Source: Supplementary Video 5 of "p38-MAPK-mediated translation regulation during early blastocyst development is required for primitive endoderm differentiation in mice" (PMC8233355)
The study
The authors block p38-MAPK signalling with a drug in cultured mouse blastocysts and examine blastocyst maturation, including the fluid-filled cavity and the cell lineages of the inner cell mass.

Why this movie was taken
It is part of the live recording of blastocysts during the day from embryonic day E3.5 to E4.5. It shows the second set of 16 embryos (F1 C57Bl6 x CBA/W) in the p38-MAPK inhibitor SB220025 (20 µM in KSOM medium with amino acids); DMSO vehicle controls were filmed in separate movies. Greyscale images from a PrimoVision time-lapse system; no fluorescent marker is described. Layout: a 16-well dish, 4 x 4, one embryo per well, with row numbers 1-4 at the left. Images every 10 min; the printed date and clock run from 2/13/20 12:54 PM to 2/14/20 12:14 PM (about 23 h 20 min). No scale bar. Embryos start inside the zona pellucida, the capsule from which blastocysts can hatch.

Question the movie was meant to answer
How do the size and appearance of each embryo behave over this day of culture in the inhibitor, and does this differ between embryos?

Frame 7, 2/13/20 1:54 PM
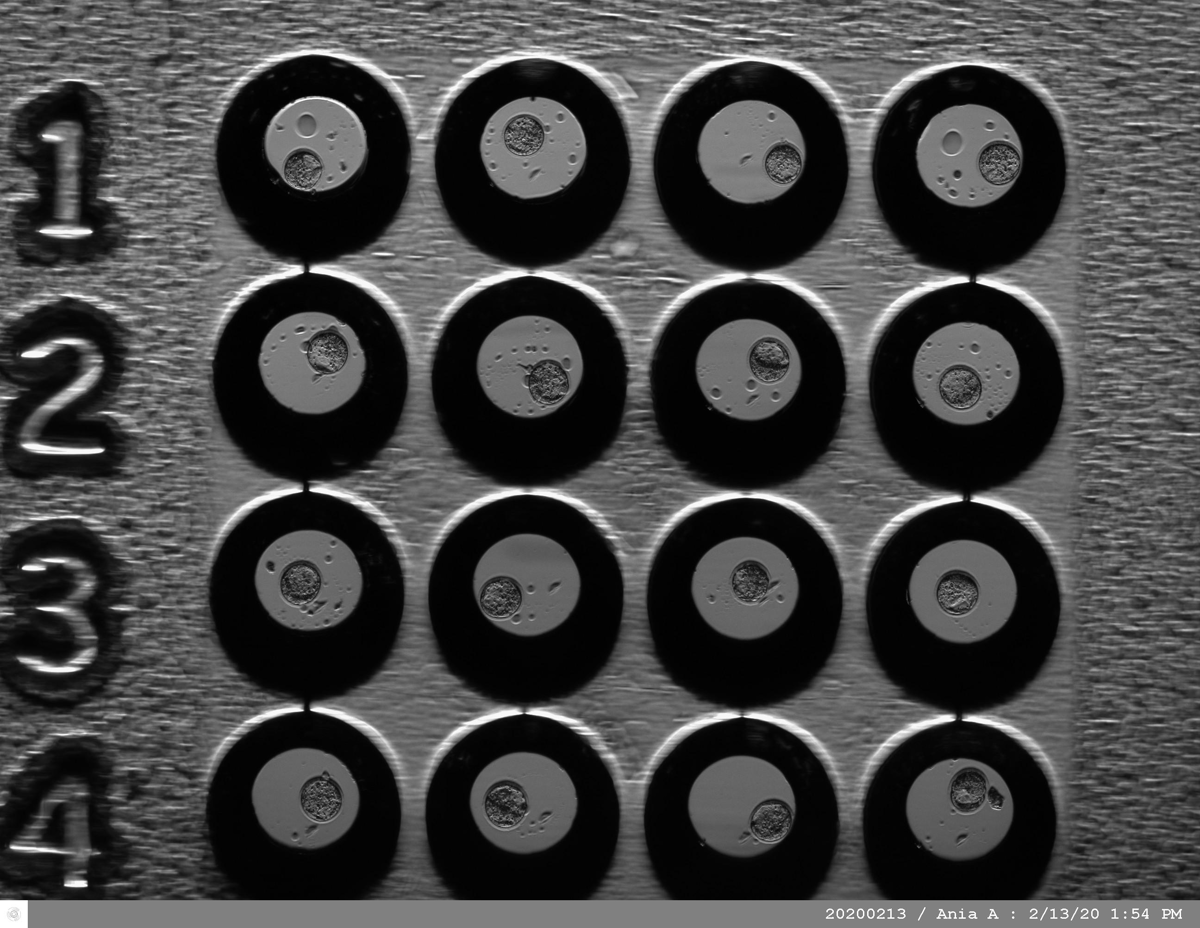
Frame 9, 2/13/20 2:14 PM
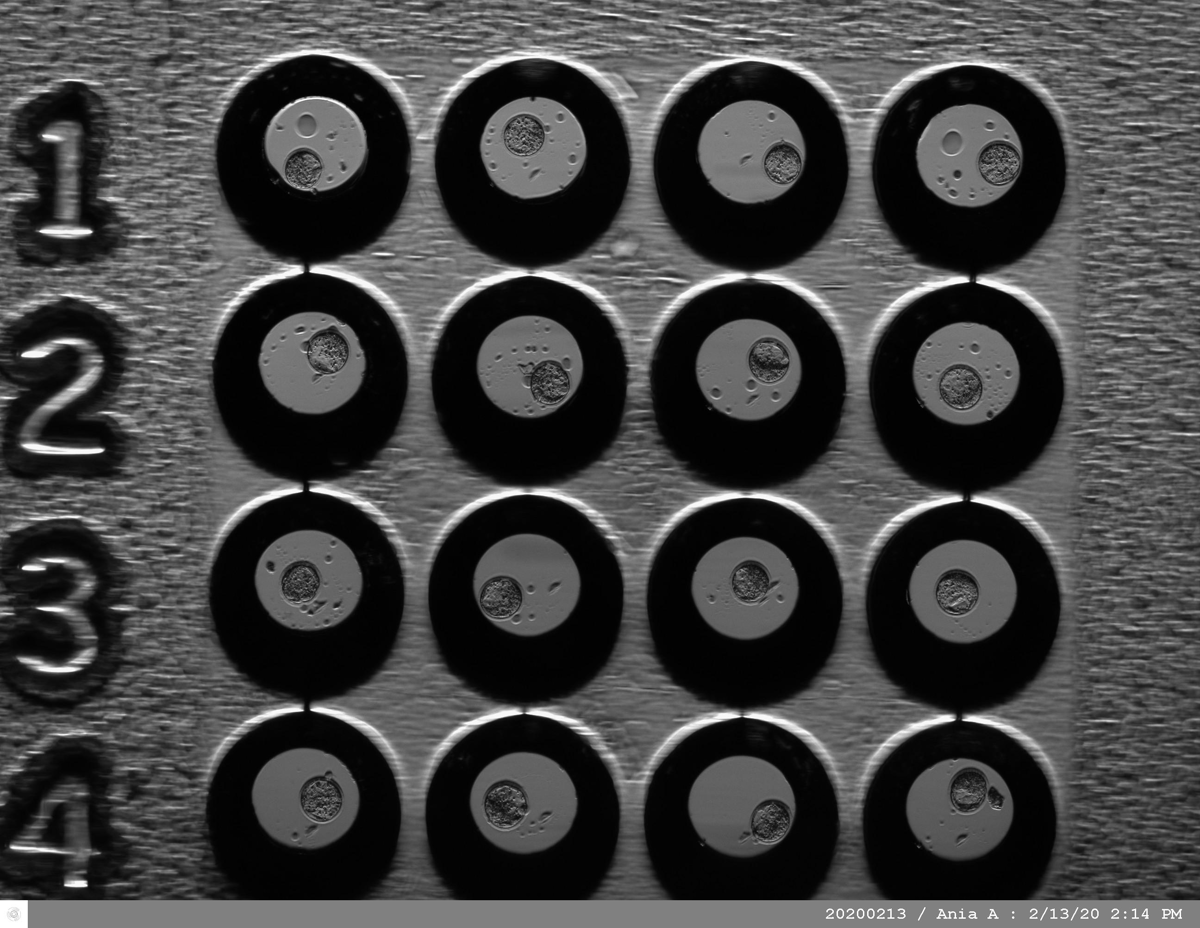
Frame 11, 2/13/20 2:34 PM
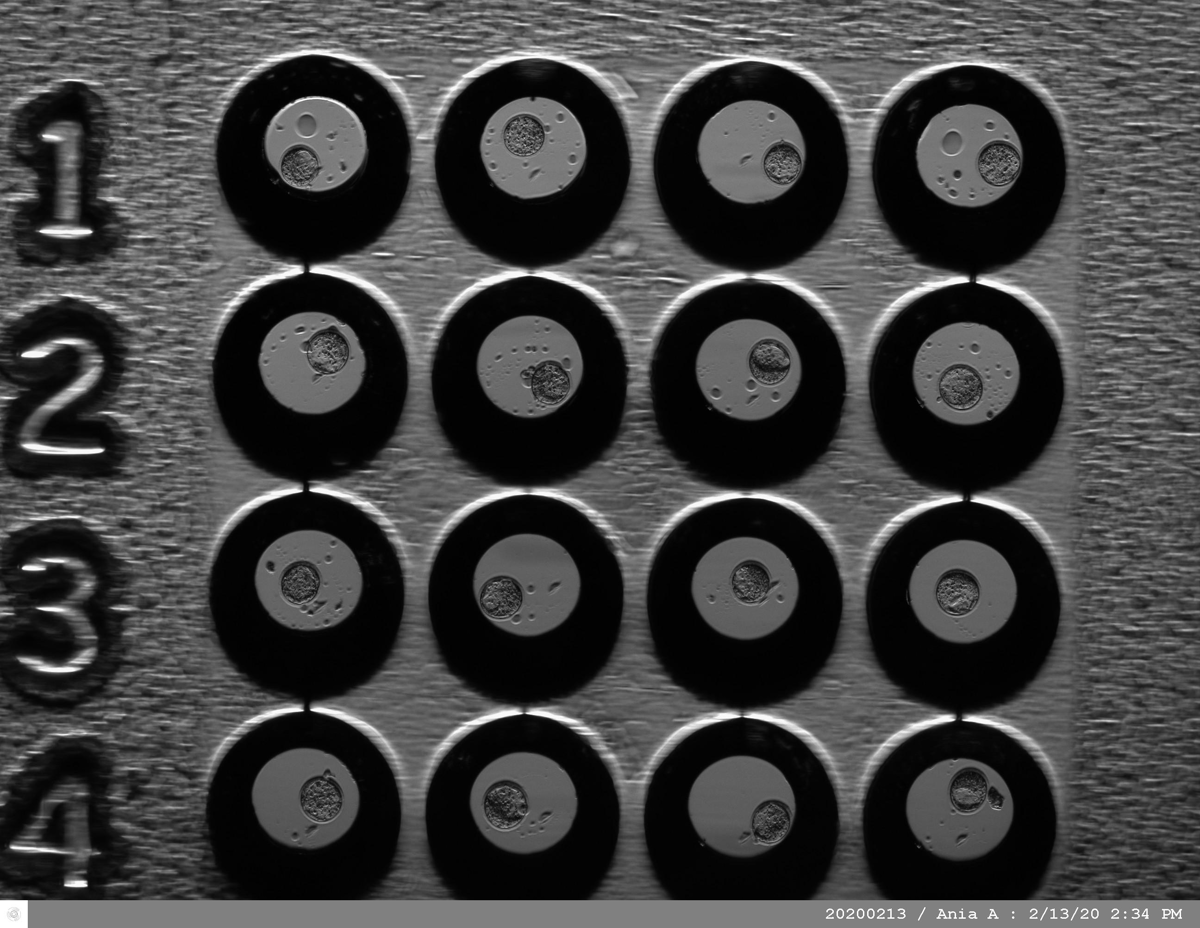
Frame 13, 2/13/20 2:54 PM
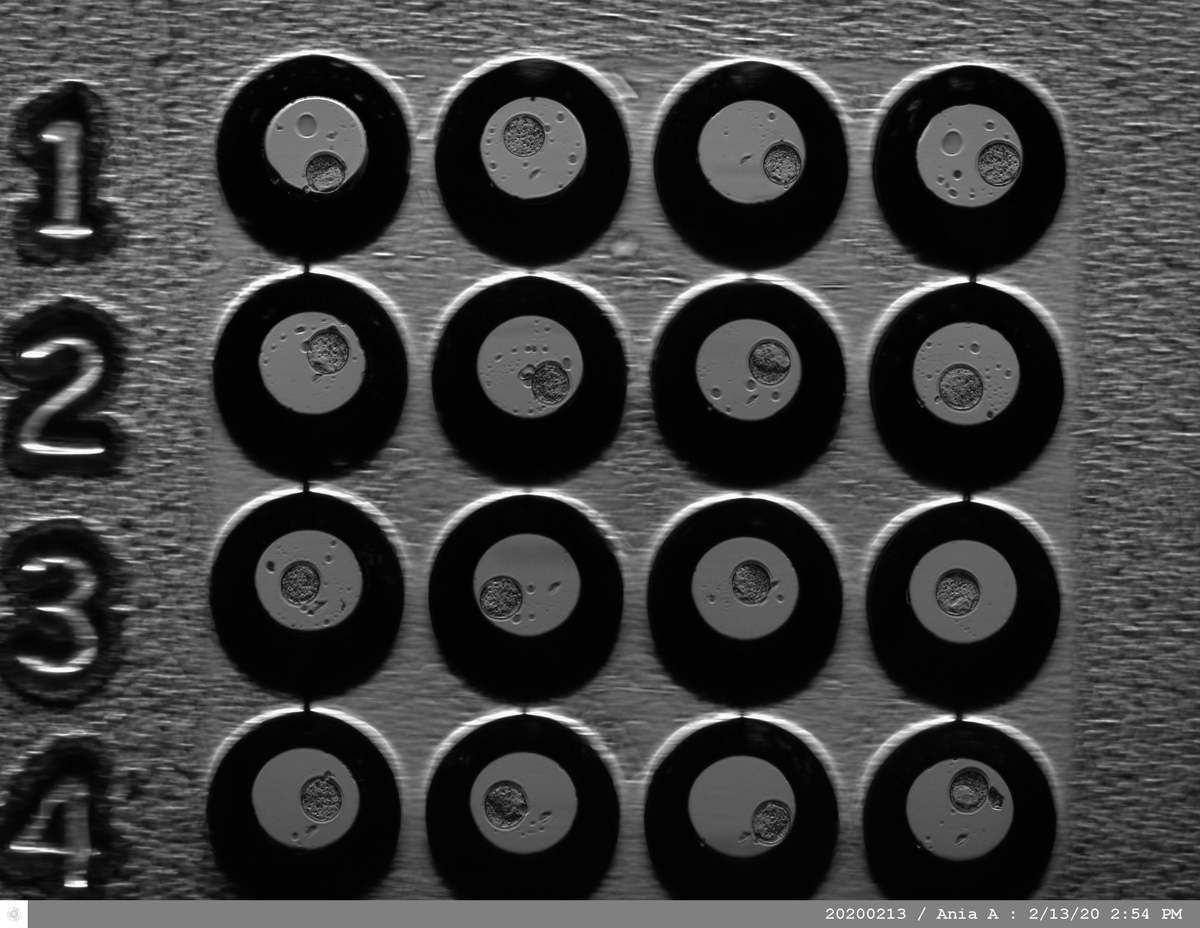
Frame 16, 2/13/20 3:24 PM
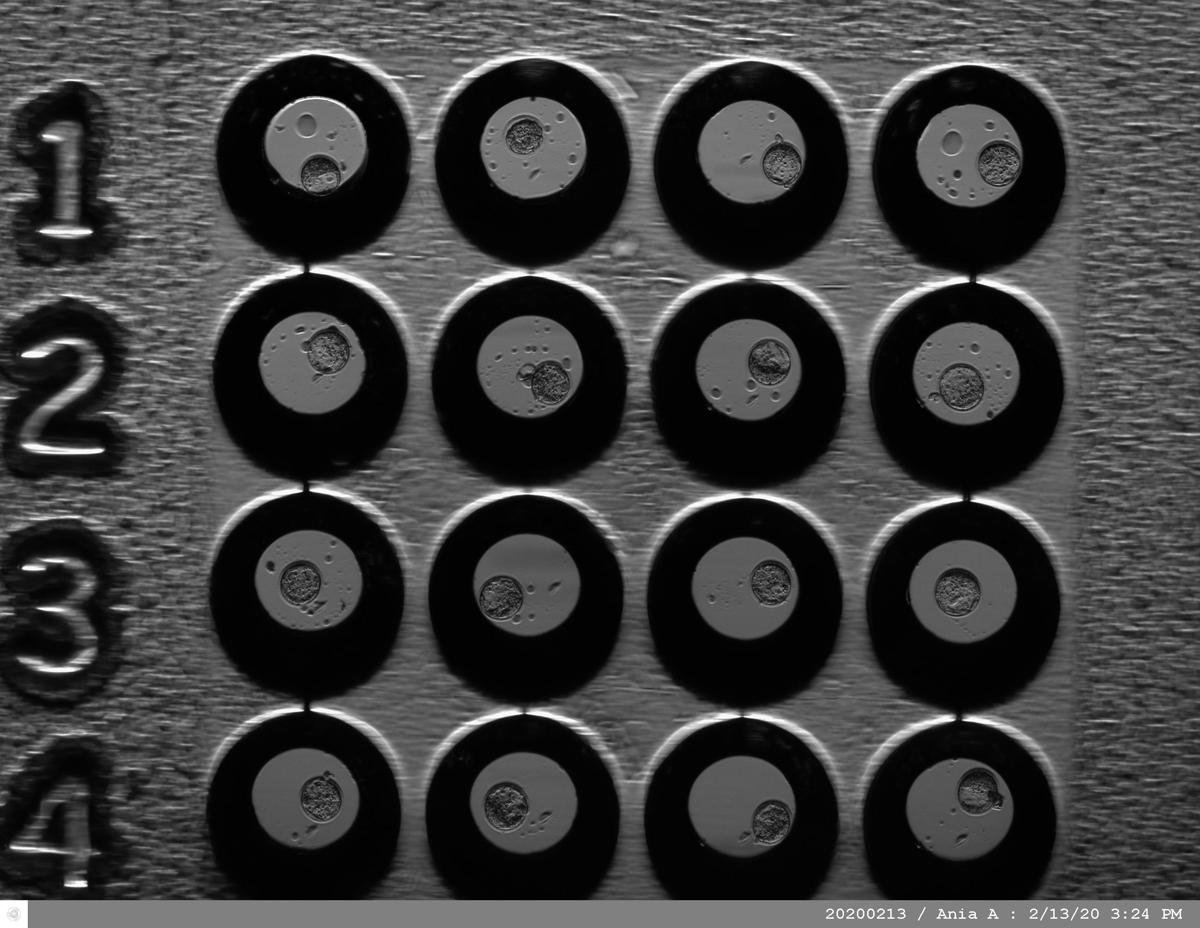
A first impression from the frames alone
External vesicle inflates and deflates on its own while the parent embryo keeps its outline. Seen: a pointed process passes the zona by 1:54 PM and is a round vesicle by 2:54 PM. During the night it swells over hours and empties within about 10 minutes (by 12:14 AM, again by 1:24 AM, and again by 5:34 AM), then re-rounds by 7:04 AM. In the two best-resolved losses the embryo keeps its outline. Inference: herniated trophectoderm may have sealed into a separate pumping compartment with its own leak threshold. If so, slow filling with sudden leakage would be a property of a small patch of epithelium and would not need the inner cell mass or the main cavity. A swelling bleb or a dying extruded cell is the main alternative.

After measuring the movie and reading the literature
Herniated embryo bubble fills slowly, empties abruptly
A bubble that one mouse embryo pushes through its capsule fills over about one to five hours and empties within one 10-minute frame at least seven times in a day, while the embryo inside shrinks little in six of the seven; the same kind of cycle is seen in untreated embryos and was described in 2017 as 'outside collapse'.

What could not be tested comes first. Whether the vesicle is sealed, whether its wall is trophectoderm, and what drives filling need dye, labels or ouabain; this greyscale movie cannot decide them.

In row 2, embryo 2, a process crosses the zona in the first hour and becomes a vesicle attached at a narrow neck for the rest of the day. It fills slowly and empties abruptly: 7 one-frame losses of 24-44% of its area between frames 11 and 136, with refilling over about one to five hours. Drift is at most 0.3 px and there are no splices or duplicates. The reader's cycle is real, with more losses than listed.

'The embryo keeps its outline' is only approximate. Embryo area changes by at most about 6% in 6 of the 7 losses and falls by 22-25% in one, at frame 125; both parts also contract at 138-141. Small dips accompany 6 or 7 of 7 losses, depending on the fit, and the five early losses differ from ordinary variation (p = 0.0001). Against coupling, that test left out the 113-114 loss, which shows no clear dip, and there is no significant correlation outside the losses. The dips are near the resolution limit. So neither full independence nor an open connection is shown.

The same cycle is clear in 3 of 5 vesicle-bearing embryos followed in the other 16-well movies, two of them in DMSO; it is probable in one and absent in one. It therefore does not require the inhibitor; whether the inhibitor changes its rate was not tested. In one inhibited embryo the vesicle leaves an empty shell, and in another a smooth sphere persists while the embryo collapses twice, so not every outside vesicle here need be the same thing.

The best explanation, at about 82%, is figure-of-eight hatching with outside collapse. PMC5383253 describes it in mouse blastocysts: outside collapse in 64 of 74 embryos, none with inside collapse, re-expansion within half an hour, and Na+/K+-ATPase, ZO2 and CDX2 in the outside part. Two things fit less well: by my debris-inclusive masks no loss reaches that paper's 50% criterion, and the inside part does shrink late in this movie.

The source paper reports equatorial area, hatching and cavity collapse, but no vesicle cycles in the text passages, Fig. 1 or the supplement passages checked. What remains new is a paired trace from one embryo. The finding is real, already known in kind, and of low interest.

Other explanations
1) Sealed trophectoderm compartment with its own pump and leak threshold: about 20%, as a sub-case of the main explanation. For: vesicle losses of 30-44% with at most about 6% embryo change in 6 of 7; no clear dip at 113 to 114; no significant correlation outside losses; in SB set 1 row 2 well 1 the embryo fit changes only -0.9% at frame 85 to 86. Against: dips in 6 of 7 (fit 1) or 7 of 7 (fit 2); joint collapse at 125 and 138-141; control 1 row 3 well 1 fits also fall at 91 to 92 (-5.6%) and 108 to 109 (-2.8%). A narrow valve-like neck predicts the same picture.
2) Swelling bleb or dying extruded cell: about 12%. For: SB set 1 row 1 well 1 keeps a smooth sphere while its embryo collapses twice; an empty shell is left in SB set 1 row 2 well 1; nuclei cannot be seen. Against: repeated refills, thick multi-lobed wall, growth over a day.
3) Focus, rotation or drift: about 3%. Against: checks and gradual regrowth after wrinkling. Rotation may explain frame 66 to 67.
4) Caused by p38 inhibition: about 3%. Against: present in both DMSO movies. An effect on its rate was not tested.

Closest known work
PMC5383253 (opened as text; its figures and movie not viewed): mouse, KSOM, time-lapse, same phenomenon named. Two blastocoels divided by the zona, opening <=25 um; outside collapse (>=50% area) in 64/74, inside collapse in 0/74, median 2 (IQR 1-4). Its Fig. 8 legend: collapsed within 5 min, re-expanded about 25 min later. CDX2, Na+/K+-ATPase and ZO2 similar inside and outside. The authors propose inflow from the inside part and possible repeated expansion and collapse. Differs here: inhibitor, strain, at least 7 losses in one embryo, smaller measured falls, later inside collapse, and a paired area trace of both parts. Left as new: only that paired trace and the possible small co-shrinkage, in one embryo.
PMC4682972 (opened): figure-of-eight mouse blastocysts with two blastocoels; no collapse cycles in the passages found.
PMC3617173 (not opened; abstract opening only): p38-MAPK in mouse cavitation and tight junctions; not herniation.

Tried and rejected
First vesicle masks merged debris with the vesicle; replaced by debris-subtracted masks. First crops missed the well. A check returned nothing and was rerun as a check. Embryo fits in two other movies mis-fitted several loss frames (control 1 frames 72, 101; SB set 1 frames 96, 112), so embryo coupling there is not tested statistically; the usable losses are mixed (-5.6, -2.8, -0.9%). No rate comparison between DMSO and inhibitor was made.

